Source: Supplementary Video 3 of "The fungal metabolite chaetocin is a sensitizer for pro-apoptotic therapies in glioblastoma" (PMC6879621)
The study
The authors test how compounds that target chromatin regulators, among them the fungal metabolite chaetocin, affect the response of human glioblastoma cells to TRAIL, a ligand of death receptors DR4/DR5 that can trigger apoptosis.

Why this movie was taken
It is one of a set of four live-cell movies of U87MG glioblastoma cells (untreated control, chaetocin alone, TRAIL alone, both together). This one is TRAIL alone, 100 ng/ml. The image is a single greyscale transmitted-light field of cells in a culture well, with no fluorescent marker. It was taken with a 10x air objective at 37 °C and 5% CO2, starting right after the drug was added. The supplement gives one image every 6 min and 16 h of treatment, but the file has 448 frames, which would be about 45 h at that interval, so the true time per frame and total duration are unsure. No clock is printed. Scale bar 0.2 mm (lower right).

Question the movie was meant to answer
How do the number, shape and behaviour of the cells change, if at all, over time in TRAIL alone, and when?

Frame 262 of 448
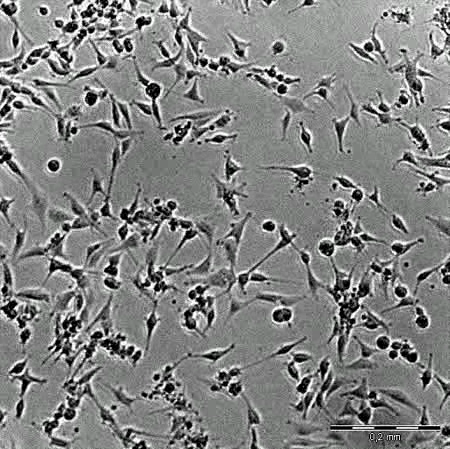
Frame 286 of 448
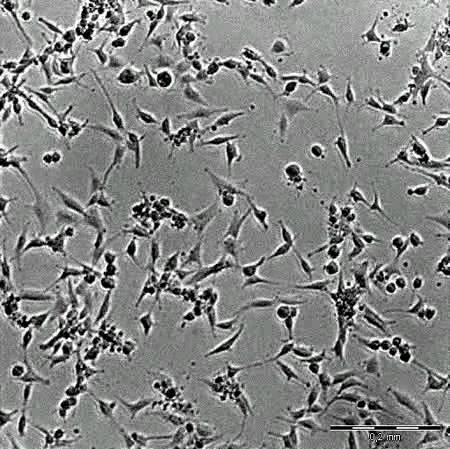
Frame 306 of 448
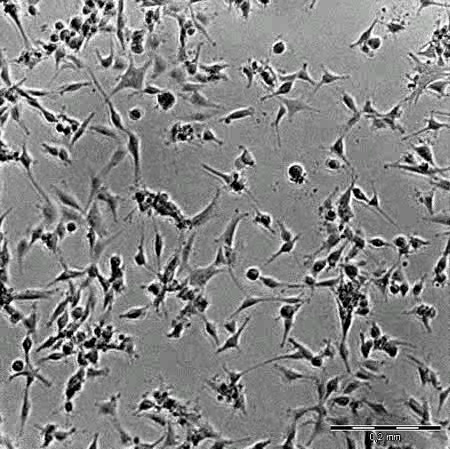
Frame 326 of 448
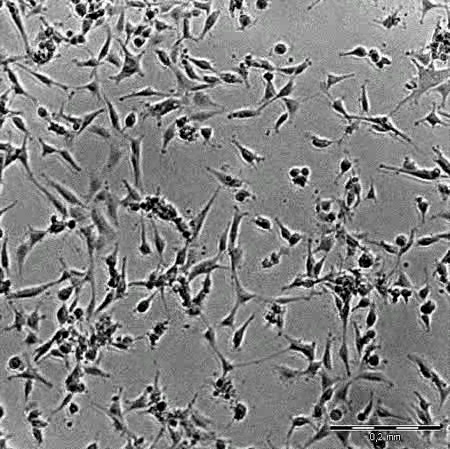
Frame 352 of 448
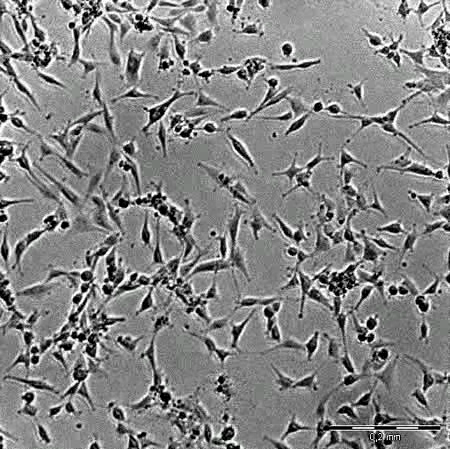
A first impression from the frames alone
One rounded U87MG cell divides into three, and at least two daughters spread. Frames: the spindle draws in to a smooth sphere by frame 286, becomes three bodies at about frames 311-313, and at least two are star- or spindle-shaped by frame 352 and later move apart. Established: extra centrosomes in tumour cells can give multipolar spindles, whose daughters are usually aneuploid. Inference: a viable multipolar division under TRAIL. The third, larger body keeps the old dark granules, so it could instead be a partly debris-made lobe or a hidden neighbour.

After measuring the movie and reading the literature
One glioblastoma cell divides into three surviving cells
In the TRAIL-only movie a single brain-tumour cell (1 clear case) rounds up and splits in one step into three cells, all of which spread and look alive when last followed; cancer cells are already known to do this.

What could not be tested comes first. There is no DNA, spindle or centrosome marker, so spindle poles, a nucleus in each daughter and aneuploidy stay inferred. Fig. 1e, f of the source paper was not seen as a picture. The claim rests on 1 clear event in 1 movie.

The mother is a long spindle cell, followed in sampled frames from frame 1 without visible division or fusion. From about frame 139 a neighbour blebs apart, and from 158-160 its fragments cling to the spindle cell. The cell draws in its tail and is round by about 284-286. It stays one round body with granules on its lower rim until 311. At 312 it is cleft three ways; at 313 there are three bodies. Nothing enters the clear space around it. Dark area is 159-180 pixels before and 160 in three parts at frame 314. Frames are not duplicated or spliced and the stage does not drift.

The main doubt was whether the larger, granule-bearing body was a cell. It sends out processes by 348-352, moves with its sister, and by 437-442 is an ordinary spindle with few granules. The left daughter also lasts to 448; the right one is followed to about 406-411. So 3 of 3 daughters spread, more than the first reader's 'at least two'.

Measurements on the other side: the threshold separates three bodies only at frame 314 and joins some of them elsewhere. The round phase, about 27 frames, exceeds 7 of 9 bipolar rows (10-24 frames by eye), but 2 of 9 look longer still, so it is no evidence for multipolarity.

A screen for round cells that split recovered this event and about a dozen bipolar divisions, but no second clean three-way split here, in the untreated control or in chaetocin alone. Three crowded cases, one in the control, stay ambiguous. The rate is unknown and nothing links the event to TRAIL.

The source paper counts live and dead cells and, in the passages searched, does not discuss division. The biology is not new: PMC13325660 quantifies spontaneous tripolar mitosis with surviving, clone-forming daughters, and cites a 2015 report of successful multipolar mitoses in glioblastoma cells, not opened here.

Verdict: a real, clean single example of a known behaviour. Debris from a dying neighbour going to one surviving daughter is one case and most likely incidental.

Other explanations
1. Bipolar division plus a debris lobe: about 5%. For: the lower body keeps the granules and the threshold often gives two objects. Against: it is a large body at 314-318, spreads, migrates and becomes a spindle with few granules.
2. Hidden neighbour, or an engulfed live cell released at mitosis: about 2%. For: a dying cell touched the mother at 158-160. Against: it had already blebbed into fragments, nothing entered at 286-312, area conserved.
3. Two quick successive divisions, apoptotic fragmentation, or a codec artefact: together about 1%. Against: three bodies within 1-2 frames, all spread and persist, no splice.

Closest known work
Nearest opened: PMC13325660 (passages read): spontaneous multipolar mitosis, mostly tripolar, in about 1-2% of MCF10A cells, 99.4% survival of the tripolar cells (over 24 h or to the next mitosis), clones grown from them. Same: spontaneous tripolar division with surviving daughters. Differs: cell line, DNA dye, no TRAIL. It cites Telentschak et al. 2015, 'Cytokinesis Failure and Successful Multipolar Mitoses Drive Aneuploidy in Glioblastoma Cells', for viable daughters that complete later mitoses; that original was not opened and its cell line not checked.
PMC2289843 (passages read): multipolar mitoses in WiT49, SW480, HEK293, unequal segregation, longer metaphase; daughter survival left open.
PMC6721694 (abstract opening only): live imaging of multipolar divisions after heat in MGC-803 and MCF-7.
PMC6375735 (abstract opening only): RIPK1 and caspase-8 affect chromosome alignment; a remote link to TRAIL signalling.
Left as new: nothing beyond one more example, in TRAIL-treated U87MG, with debris going to one daughter.

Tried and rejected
Doubled outline at frame 15 as two overlaid cells: rejected, codec refresh. Long round phase as a sign of tripolar mitosis: withdrawn, 2 of 9 bipolar rows look longer. Automated three-fold-shape search: 1,526 hits here and 2,125 in control, unusable for counting. Further tripolar candidates: crowded or with a body already attached, left ambiguous. A cell at x224 y187 pinches at 180-182 and is one spread cell by 205-219, a possible failed cytokinesis, not pursued. TRAIL effect on tripolar rate: not testable with 1 event.

